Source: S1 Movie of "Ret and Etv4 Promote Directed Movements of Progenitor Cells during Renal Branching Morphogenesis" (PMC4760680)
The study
The authors culture fetal mouse kidneys and use time-lapse imaging of rare, fluorescently labeled clones to follow individual cells of the ureteric bud (UB), the branching epithelial tube that forms the collecting ducts. They also test what Ret and Etv4 do in these cells.

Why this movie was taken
It is the baseline part, before mutant and wild-type cells are compared. E11.5 or E12.0 kidneys were explanted and imaged by epifluorescence. Rare UB cells were labeled by Cre-driven MADM recombination; labeled cells have the same genotype as the rest of their kidney (wild-type or heterozygous, not stated per clip). Images are grayscale; colored dots added by the authors mark tracked founder cells and their daughters. The UB is visible as a fainter gray shape; its ends are called tips, the tubular parts behind them trunks. The file joins four separate sequences, labeled Fig 1A to Fig 1D; the clock in hours restarts with each (0 h = clone first detected). Frame interval not stated; no scale bar in the frames shown.

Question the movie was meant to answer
Where do a labeled tip cell and its descendants go as the UB grows and branches, and do they divide?

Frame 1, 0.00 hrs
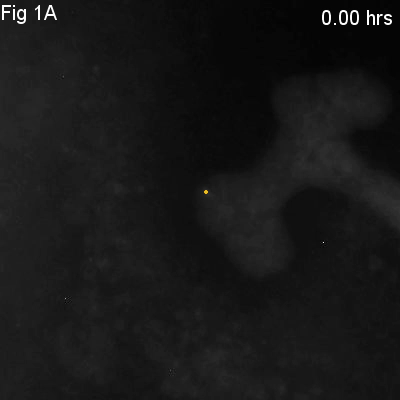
The ureteric bud in this explanted kidney has already branched and appears poised for more: a stalk, probably the ureter side, leads to a fork whose two arms end in swollen tips. One tip is two-lobed, and the other is broad with two blunt corners, as expected if it is starting to split. The bud is a single-layered epithelial tube around a lumen. From other work, the surrounding mesenchyme secretes GDNF, which activates the receptor Ret on tip cells and turns on Etv4 and Etv5, supporting proliferation and branching. The mesenchyme is not resolved here, so this signalling is background rather than something the frame shows.

Tips must keep their own cells while supplying the trunks that lengthen behind them. Rare MADM recombination marks single cells, so a clone can reveal whether a tip founder's descendants stay at the tip, enter new tips or get left behind in trunk. Because labelled cells share the genotype of their kidney, this is baseline behaviour, without competition between genotypes.

At 0 h the authors mark one founder at the outer margin of the broad tip, near one of its corners. Its own fluorescence is barely detectable, probably because reporter protein is just accumulating after recombination. Neither division nor movement can be judged yet.

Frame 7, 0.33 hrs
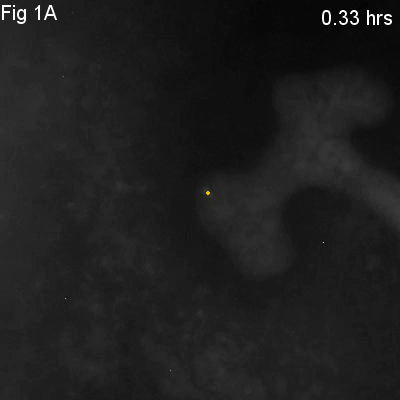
The bud did not visibly grow or branch in these 20 minutes: both swollen tips and the stalk keep essentially the same outline, and the broad tip still has its two blunt corners with no deeper cleft between them. That fits the pace of the process, since in cultured kidneys a tip takes many hours to enlarge and split, through many cell divisions and rearrangements within the epithelium.

The founder remains a single marked cell at the margin of the same corner. Its marker sits very slightly further inside the edge, a shift too small to separate cell movement from tissue drift or from how the marker was placed. The slight overall brightening extends beyond the bud, so it does not show reporter building up in the founder. The cell has therefore neither divided nor left the tip so far, but this interval is probably too short to test its fate.

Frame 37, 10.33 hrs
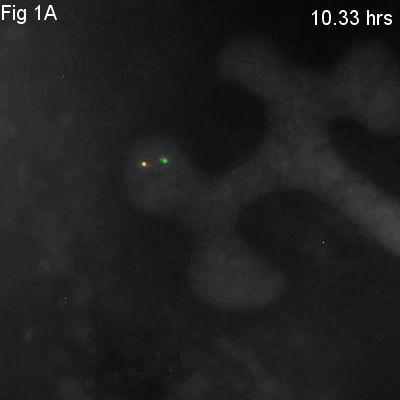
The broad tip has completed its split, and the labelled founder has divided, with both daughters carried into one of the two new tips. The founder divides early, and by 1.00 h two cells are marked almost touching at the same corner. The two corners then swell and move apart as the tissue between them narrows into new trunk, confirming that this tip was about to branch. The other arm's two lobes have also grown into separate branches.

The daughters advance with their tip, staying in its outer part while other tip cells form the new trunk. They also drift apart, to about a quarter to a third of the tip's width, so unlabelled cells probably now lie between them. Growth and neighbour exchange could do this. In other work, dividing tip cells round up into the lumen and one daughter reinserts a few cells away, but that step is not resolved here. Faint reporter signal is now visible around both daughters, consistent with continued accumulation.

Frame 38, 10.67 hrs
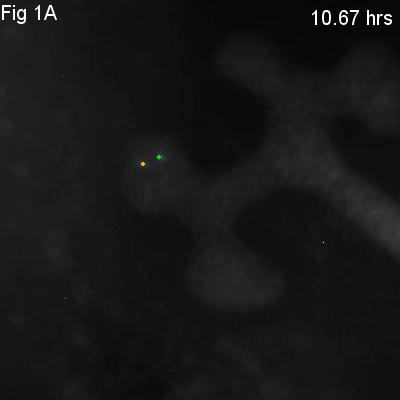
Both daughters remain in the outer part of the same new tip, with no further division or exit toward the trunk in these 20 minutes. The inner daughter's marker jumps toward its sister, but the reporter glow beside it hardly moves: it lay on one side of the marker before and lies on the other now. The apparent approach is therefore mostly marker placement; the glows of the two cells stay about as far apart as before.

Faint reporter signal still surrounds both daughters. The whole field has dimmed, so this is not evidence of reporter loss.

The new tips keep their shapes. The clone's tip sits very slightly further out, which could be slow growth or tissue drift. Neither tip is visibly starting to split again; they are probably still enlarging through growth too slow to resolve here.

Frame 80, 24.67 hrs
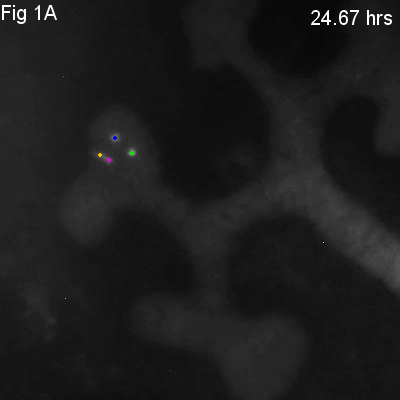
The clone has gone through a second round of division while its tip split again, and all four descendants went into the same daughter tip. Two cells are still marked at 14.00 h and four at 14.33 h, most simply because both daughters divided within the same 20 minutes. With the first division by 1.00 h, that gives both sisters a cycle of about 13 h, so the absence of further division by 24.67 h, only about 10 h later, is unsurprising.

The tip elongates from about 13 h, is clearly two-lobed by 17.67 h and ends as two swollen tips. Its sister broadens and splits more unequally, and the trunk connecting them lengthens. No labelled cell enters the clone's neighbouring tip or that trunk, probably because the founder's descendants were all on one side when the tip split.

The four cells spread apart, though two stay close, implying mixing with unlabelled neighbours. They now lie mid-tip, with unlabelled epithelium beyond them, so some could later be left in trunk. Their glow stands out more against the bud, consistent with reporter accumulation.

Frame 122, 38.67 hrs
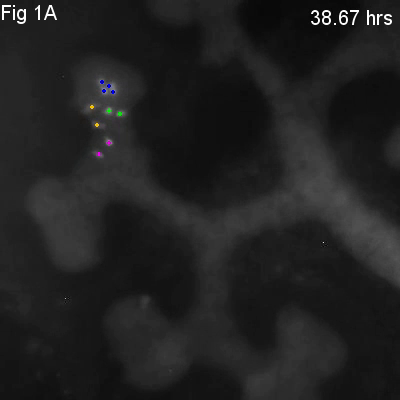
The tip is now feeding its own trunk: descendants of one tip founder keep their place in the advancing tip or are left in the new stalk, as the last note suggested. A third round of division turns four cells into eight by 27.67 h, with the most distal cell going first at about 25.7 h and the two most proximal last. The tip then pulls away, narrowing behind and broadening from about 34 h, probably ahead of another split.

The most distal cell's descendants advance with the tip. The most proximal pair barely advances and ends in trunk; the other four lie around the tip's base and neck. Gaps open along the axis between formerly close cells, so the trunk probably lengthens by growth and rearrangement between them.

Only the distal pair divides again, both sisters by 38.00 h, making ten cells after a cycle of about 12 h. The others have gone about 11-12 h since birth, so they are not yet measurably late. Higher tip proliferation, known from other work, would fit the distal cells leading twice, but this interval cannot establish it.

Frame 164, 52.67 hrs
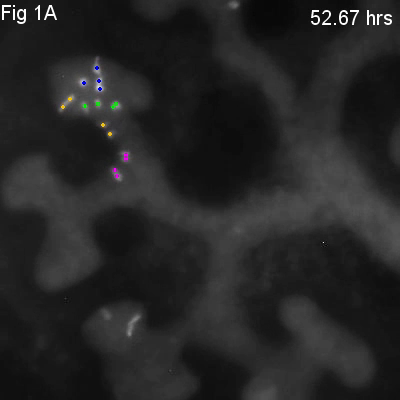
The clone completes a fourth round of division and now spans tip and trunk, ten cells becoming sixteen by 48.00 h. The six lagging cells each divide between 43 and 48 h, starting with one in the neck and ending with the proximal pair in the trunk (by 45.3 and 48.0 h), so leaving the tip does not stop division. Their cycles still ran longer, about 15-20 h against about 12 h for the distal pair, and the trunk pair took about 18-20 h. The four distal cells, meanwhile, go at least 14 h without dividing again, so the distal lead does not hold in every generation.

Fate follows position more than close kinship: one sister pair of cells splits up, one cell's daughters being carried into a corner of the widening tip and the other's staying in the neck. Distal cells spread through the tip, while daughters in the trunk stay side by side, suggesting less neighbour exchange there. One distal cell extends a thin process to the tip's edge.

The clone's tip broadens into two corners, probably preparing to split, with no labelled cells far into one side. Its sister has already formed two branches. In another tip, an untracked labelled cell rounds up at about 41 h and is two cells by 42 h.

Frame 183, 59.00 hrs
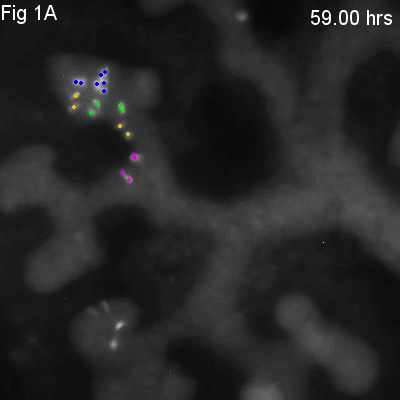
The distal cells start a fifth round of division as the tip splits, taking the clone from sixteen to nineteen marked cells. The cell with a process at the tip's edge keeps it until 53.00 h, is compact at 53.33 h and is two cells at 53.67 h, so it probably withdrew the process to round up for mitosis. A neighbour divides by 56.00 h and a third by 59.00 h. Their cycles lasted about 16-21 h, longer than their previous 12 h. Cells in the neck and trunk do not divide, but they divided more recently, so this does not show that they cycle more slowly.

One corner of the tip rounds into a distinct lobe. No labelled cell is clearly inside it, though one pair lies near its base, so the clone is again mostly inherited by one side. Neck cells shift sideways with the trunk's edge, suggesting bending or tissue drift more than migration. In the other tip, the untracked sisters, lying end to end at 52.67 h, pull apart into two compact bodies: dispersal, not a new division. A dimmer labelled cell beside them does become two by about 54 h, probably by dividing.

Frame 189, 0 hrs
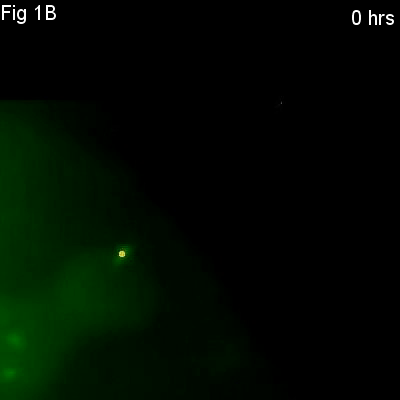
This is a different kidney, so nothing here continues the first clone, which ends at nineteen marked cells with no further change after 59.00 h. The new explant is at an earlier stage: one swollen ureteric bud tip projects from broader epithelium behind it. Its front is wide and blunt, perhaps because it is enlarging toward a split, but no cleft is visible.

A single founder lies at the outer margin, near one corner of this tip. Unlike the first founder, it already has clear reporter glow around its marker, so recombination probably happened long enough ago for protein to build up. Two untracked bright spots lie further back, probably other labelled cells. Fainter signal beyond the tip probably comes from surrounding mesenchyme and out-of-focus tissue.

The founder's place at one corner resembles the first clone's start. If position decides inheritance, its descendants should mostly enter the branch formed from that corner; division and movement cannot be judged yet.

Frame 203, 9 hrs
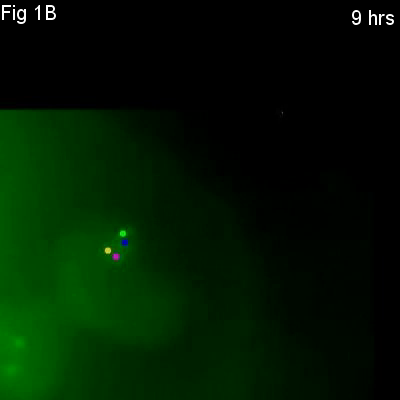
The founder's descendants go through two rounds of division while the tip starts to split, and all four cells stay in the corner where the founder began. Two cells are marked by 2 h and still two at 8 h, then both divide by 9 h. That implies a cycle of roughly 6-8 h, faster than in the first clone. However, the founder's glow was already elongated at 0 h, so it may have been dividing or two unresolved cells, making the true cycle longer.

The first daughters move from touching to clearly separate by 7 h, and the four cells then lie as two close pairs, probably sisters. One pair sits at the outer margin and the other deeper in the tip, consistent with growth or neighbour exchange between them.

The tip widens, and its opposite corner swells outward as a broad lobe with a shallow dip between. No marked cell lies in that lobe, which supports the prediction that position decides inheritance, although the split is incomplete.

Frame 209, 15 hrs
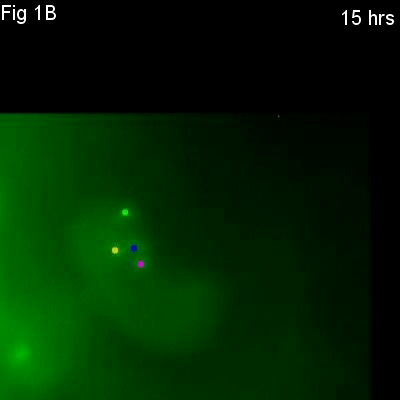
The four cells scatter through their half of the splitting tip without dividing again, mostly by parting from their probable sisters soon after division. Each close pair separates mainly between 9 and 12 h. The outer pair moves about four times as far apart by 12 h and then holds that spacing, while the deeper pair roughly doubles its gap by 11 h and drifts slightly further later. The tip grows far too little in that time for stretching alone to explain this, so unlabelled cells have probably come between the sisters. The timing fits the dispersal after mitosis known from other work, though reinsertion from the lumen is not resolved here.

One cell is now near the outer end of its lobe, while its probable sister lies closer to cells of the other pair. The opposite lobe extends further and the dip deepens, still with no marked cell clearly in that lobe. However, one cell now sits at the margin toward the dip, so it may be left near the new fork.

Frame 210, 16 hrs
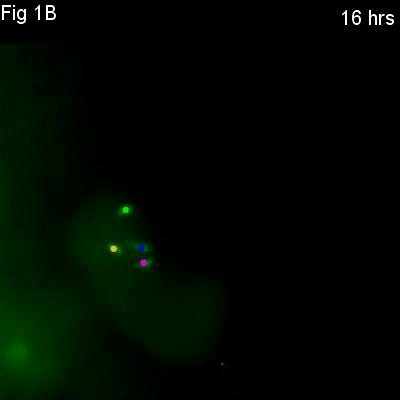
None of the four cells divides in this hour, and all stay in their half of the splitting tip. With the last divisions seen by 9 h, each has gone about 7 h or more without dividing. That is still compatible with the earlier 6-8 h estimate, but leans toward its longer end.

The cells' shapes are clearer against a much dimmer background, probably from changed focus or exposure rather than a burst of reporter synthesis. The cell between the deepest one and the margin has a long, faint extension reaching inward, and its neighbour toward the dip is also drawn out. Both are probably columnar cells spanning much of the epithelial wall, although an overlapping unresolved cell could also explain the long glow. The first cell's marker jumps outward, but mostly along this stretched glow, so the wider gap from the deepest cell may partly reflect marker placement. The two lobes keep essentially their shape, with no marked cell in the opposite one.

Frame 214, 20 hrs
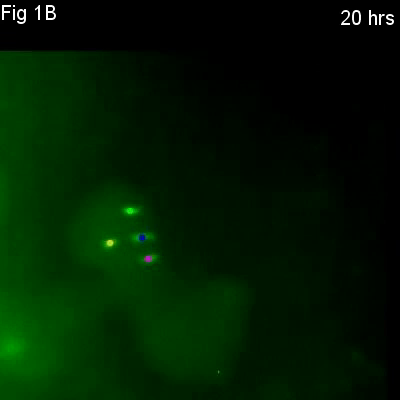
The splitting tip has resolved into two distinct branches, and all four cells remain in the one formed at the founder's corner. The opposite lobe advances and widens, ending with a blunt, squared front, while the bridge between the lobes narrows, probably as early trunk. No marked cell lies in the opposite lobe, so this clone again fits inheritance by position. The cell nearest the fork shifts slightly outward with its branch's margin rather than lagging behind, though it could still be left in trunk.

The clone keeps rearranging without dividing. The cell with the long extension moves toward the cell at the branch's outer end and away from its neighbour near the fork, opening that gap mainly between 17 and 19 h. Its extension retracts or leaves focus, so rounding before mitosis is possible but unproven.

The cells have now gone at least 11 h undivided, so the 6-8 h cycle estimate does not hold for this generation.

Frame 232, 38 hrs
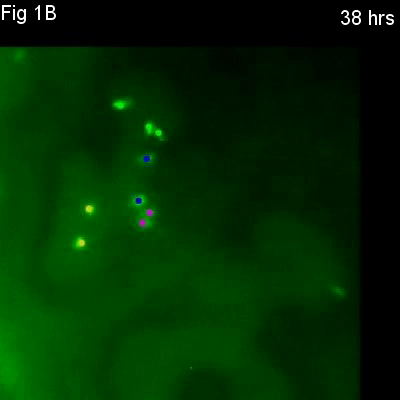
The clone goes through a third round of division as its branch elongates and sorts the descendants between advancing tip and probable trunk. The four cells divide one after another, about an hour apart, starting with the outermost by 21 h and ending with the deepest by 24 h, making eight cells after cycles of roughly 11-16 h. The cell that lost its extension is second, by 22 h, so that loss was probably rounding for mitosis.

The outermost cell's daughters separate quickly and ride the new tip; one rounds up at 34 h and is two by 35 h, giving nine. The pair nearest the fork stays together and falls behind, as suspected. Between them, one sister advances while the other remains near that pair, mainly after 29 h, so even sisters can be parted, probably as tissue grows between them. The deepest cell's daughters end in what looks like a separate lobe, suggesting the branch has split and the clone populates both parts.

The opposite branch also splits. An untracked labelled cell appears at one of its tips from about 32 h; its origin is unclear.

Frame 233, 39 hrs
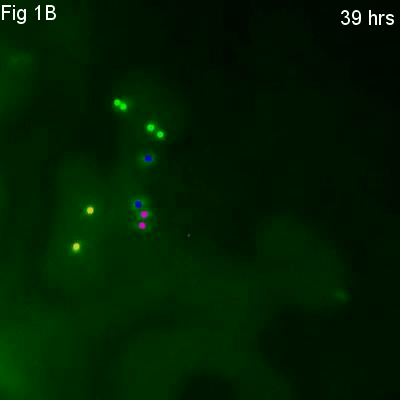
The outermost tip cell has divided, taking the clone from nine to ten cells, with two bodies now nearly touching at the front of the branch. Its glow at 38 h was drawn out, but it had been so since about 31 h, as expected of a columnar cell; it was compact only at 36 h, which may have been its rounding for mitosis, with daughters too close to resolve until now. It was born by 21 h, so its cycle lasted roughly 15-18 h. Its sister had divided by 35 h, after about 14 h, and that sister's daughters remain close together nearby.

Both daughters of the original outermost cell have therefore divided again while advancing with the tip. The six other descendants, including those left behind in probable trunk, have not divided for about 15-17 h. This fits the higher tip proliferation known from other work, but the lag is short, and the first clone's trunk cells also lagged and later divided.

The trailing cells shift only slightly, and the two in the separate lobe part a little further. The branches keep their shape, and the general dimming is too widespread to mean reporter loss.

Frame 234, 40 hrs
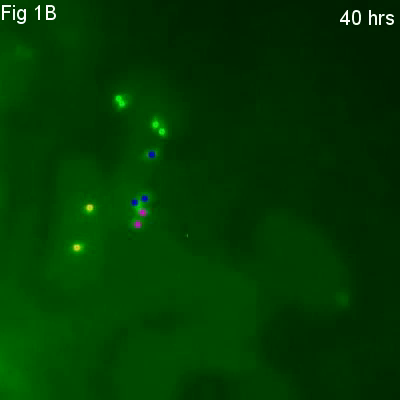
One of the cells left behind in the probable trunk divides, taking the clone from ten to eleven cells. This is the trailing member of the sister pair parted earlier. Its glow already extended to one side of its marker at 39 h, so it may have been in late division then, and two bodies now lie side by side next to the pair nearest the fork. Having been born by 22 h, it cycled in about 18 h, at the upper end of the 15-18 h of the last tip cell to divide.

This weakens the case for slower division behind the tip: as in the first clone, trailing cells lag but do not stop. Its sister, carried further forward, has not divided, so the more advanced sister did not divide first. The other four older descendants also remain undivided.

The front pairs stay close together and shift only slightly, and the general brightening is too widespread to mean new reporter.

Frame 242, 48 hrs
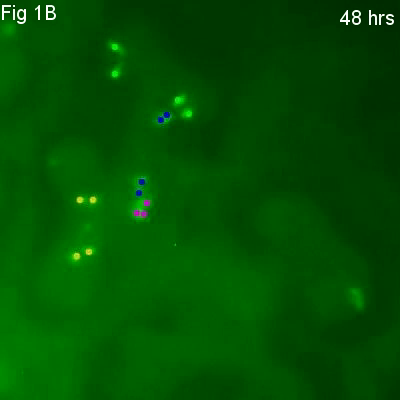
The lagging descendants catch up: four divide, taking the clone from eleven to fifteen cells. The rear cell of the pair nearest the fork divides by 41 h and one cell in the separate lobe by 43 h; the other lobe cell and the forward sister left undivided at 40 h follow by 46 h. Their cycles run about 18-24 h, and the remaining cell near the fork has gone at least 25 h. No front cell divides, so timing looks desynchronised rather than clearly faster at the tip.

The newest front sisters move from touching to about three and a half times as far apart, while the two front pairs diverge, suggesting a widening tip with neighbour exchange. The forward sister's lineage advances with them, but the five cells near the fork stay clustered and move little, so trunk probably lengthens between.

The separate lobe itself now bulges in opposite directions around a narrower middle, with one pair behind each end: apparently another split sharing the clone.

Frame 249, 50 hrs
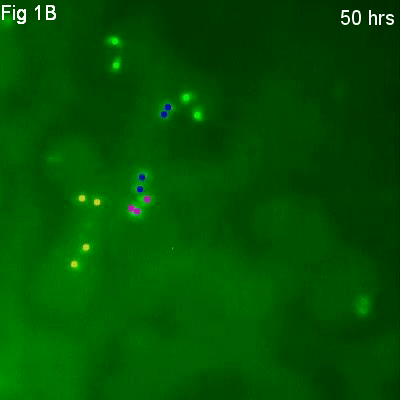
No marked cell divides in these two hours, so the second clone ends at fifteen cells, but the branch keeps growing and spreading them. The four front cells have gone at least 11 h since birth, within the cycles seen so far. The undivided cell near the fork has now gone at least 27 h, although its separation from the neighbouring pair grows slightly.

The two front pairs diverge further, consistent with continued tip widening. The pair behind them moves forward a little more than the cluster near the fork, so the probable trunk between lengthens only slightly. In the separate lobe, the lower pair parts by about half again: one sister moves out into the bulging end while the other shifts back toward the narrow middle, as could happen when a tip sorts sisters between tip and trunk.

One founder's descendants therefore occupy several new tips and the probable trunk behind them, while the original opposite branch received none of them.

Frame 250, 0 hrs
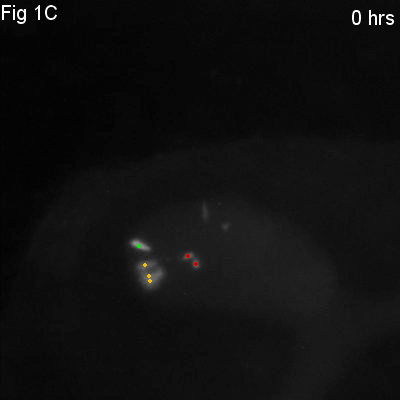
This is a third kidney, so the second clone ends at fifteen cells and lineage tracking starts afresh. The ureteric bud here appears as a broad, swollen arm, with what looks like a stalk curving away from its opposite end. The dim zone around it is probably mesenchyme. No cleft is visible at the labelled end, so it probably has not begun to split.

Six cells are marked in three groups: a single bright cell, a cluster of three beside it and a dimmer, close pair further in. The groups probably represent separate founders, some of which had divided before detection, but kinship cannot be established from one moment. The single cell is elongated and points inward from the bud's margin, as a columnar cell spanning the epithelial wall would. The cluster's glow is only partly resolved into separate bodies, so its count relies on the authors' markers.

Having groups at different depths allows a direct comparison: if position decides fate, the outer cells should advance with the tip, while the inner pair is likelier to enter trunk.

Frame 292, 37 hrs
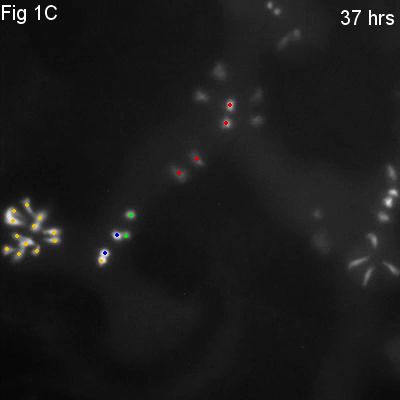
The tip sorts these cells as its branch lengthens: only part of the outer cluster stays in the advancing tip, while the rest becomes trunk. The inner pair falls behind first, divides to four by 17 h, then strings out along the trunk to the new fork. My prediction held for them but not for the single outer cell. It and a cell marked separately beside the cluster by 8 h, whose origin is unclear, become compact and sit behind the cluster by about 12 h; each divides once, by 20 and 18 h, and their daughters end in trunk. A descendant of the cluster trails by 17 h. A starting place near the margin therefore does not guarantee staying in the tip.

From 23 to 37 h the tip group grows from six to twelve, while none of the nine trailing cells divides after 20 h, better support for faster tip proliferation than the earlier clones gave. Tip cells are mostly elongated, probably columnar around a lumen; many trailing cells look compact. An unlabelled lobe beside the labelled tip becomes a separate branch, again inheriting no marked cell.

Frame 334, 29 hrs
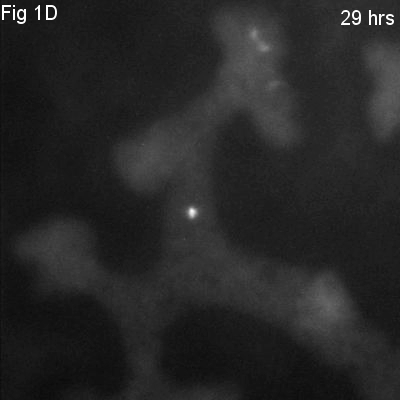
In a fourth kidney, one tip cell drops out of the advancing tip and settles in trunk while the bud branches around it. The third clip ended at 39 h with its nine trailing cells still undivided. Here, a blunt tip with radial striations, probably columnar cells around a lumen, contains a faint, elongated labelled cell, indicated at 0 h. The tip becomes two-lobed by about 4 h. The same cell, followed hourly, turns compact and falls from its lobe into the base near the fork, its distance from the lobe's end growing about 2.5-fold between 1 and 15 h. It then barely moves while that branch extends and splits repeatedly.

I see no division of this cell through 29 h. It brightens, which suggests accumulating reporter, undiluted by division. Cells kept in tips do divide: two elongated labelled cells in the opposite lobe, visible by 5 h, are both compact at 11 h and are two pairs by 12 h. Other labelled cells appear in this branch's own tip by 19 h, and one rounds up at 28 h and is two by 29 h. None was visible there at 15 h, so they are probably a later-detected clone rather than this cell's daughters. This fits greater tip proliferation, though only one trunk cell is followed.

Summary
The ureteric bud grows by letting its tips widen, split and advance, while cells that fail to keep up become trunk. In the first kidney, a founder at one tip corner divided by 1 h, and its daughters entered one new tip by 10.33 h. The clone reached four cells by 14.33 h, eight by 27.67 h, sixteen by 48 h and nineteen by 59 h, spread through an advancing tip, its neck and new trunk. In the second, four cells dispersed through one half of a splitting tip between 9 and 15 h. They became fifteen by 46 h, in several new tips and probable trunk. In the third, part of the labelled population trailed into trunk; from 23 to 37 h the tip group doubled from six to twelve while nine trailing cells did not divide. In the fourth, one tip cell followed from 0 h lay near the fork by 8 h, then stayed in trunk without visible division through 29 h, while labelled cells in two tips divided. GDNF-Ret signalling probably supports this growth, but was not imaged.

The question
The movie answers clearly that labelled tip cells can divide repeatedly and that their descendants can both stay in tips and be left in trunk. The first clone shows this best: one tip founder at 0 h, then descendants from tip to trunk at 38.67 h. The second agrees at 40 h, though its trunk boundary is less distinct. A descendant's fate followed position more than kinship, but not strictly, since some outer cells in the third kidney dropped back by about 12 h. The fourth shows a tip cell becoming trunk. Whether tip cells divide faster is answered only partly: distal cells of the first clone cycled in about 12 h against 18-20 h for its trunk pair, but then took 16-21 h themselves, and trailing cells in both early clones did divide. Four clips cannot give the frequency of each fate.

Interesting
First, tip sisters often part soon after division (second kidney, fourfold between 9 and 12 h), whereas trunk daughters in the first kidney stay adjacent at 52.67 h and those in the third separate only slowly. Trunk epithelium may permit less neighbour exchange. That cannot simply mean no luminal mitosis, since other work reports luminal mitosis and neighbour exchange in newly formed trunks too (PMC12710801, a preprint). I am moderately confident of the pattern; confocal imaging with labelled membranes and nuclei could compare sister separation and show any reinsertion from the lumen.

Second, a clone starting at one corner entered only that corner's branch at the first split (10.33 h; 20 h in the second kidney). Mixing may be too local to cross a tip before it splits. I am fairly confident of the pattern but not the cause; photoconverting cells at corners and centre before splitting would test it.

Third, trunk cells differ in cycling: some divide at 43-48 h in the first clone and 40-41 h in the second, while the third and fourth kidneys show pauses of 17 h or more. This could be delayed exit from tip behaviour or kidney-to-kidney variation. Confidence is low; a FUCCI cell-cycle reporter, followed by Ret and Etv4 staining, could relate cycling to time since leaving the tip.

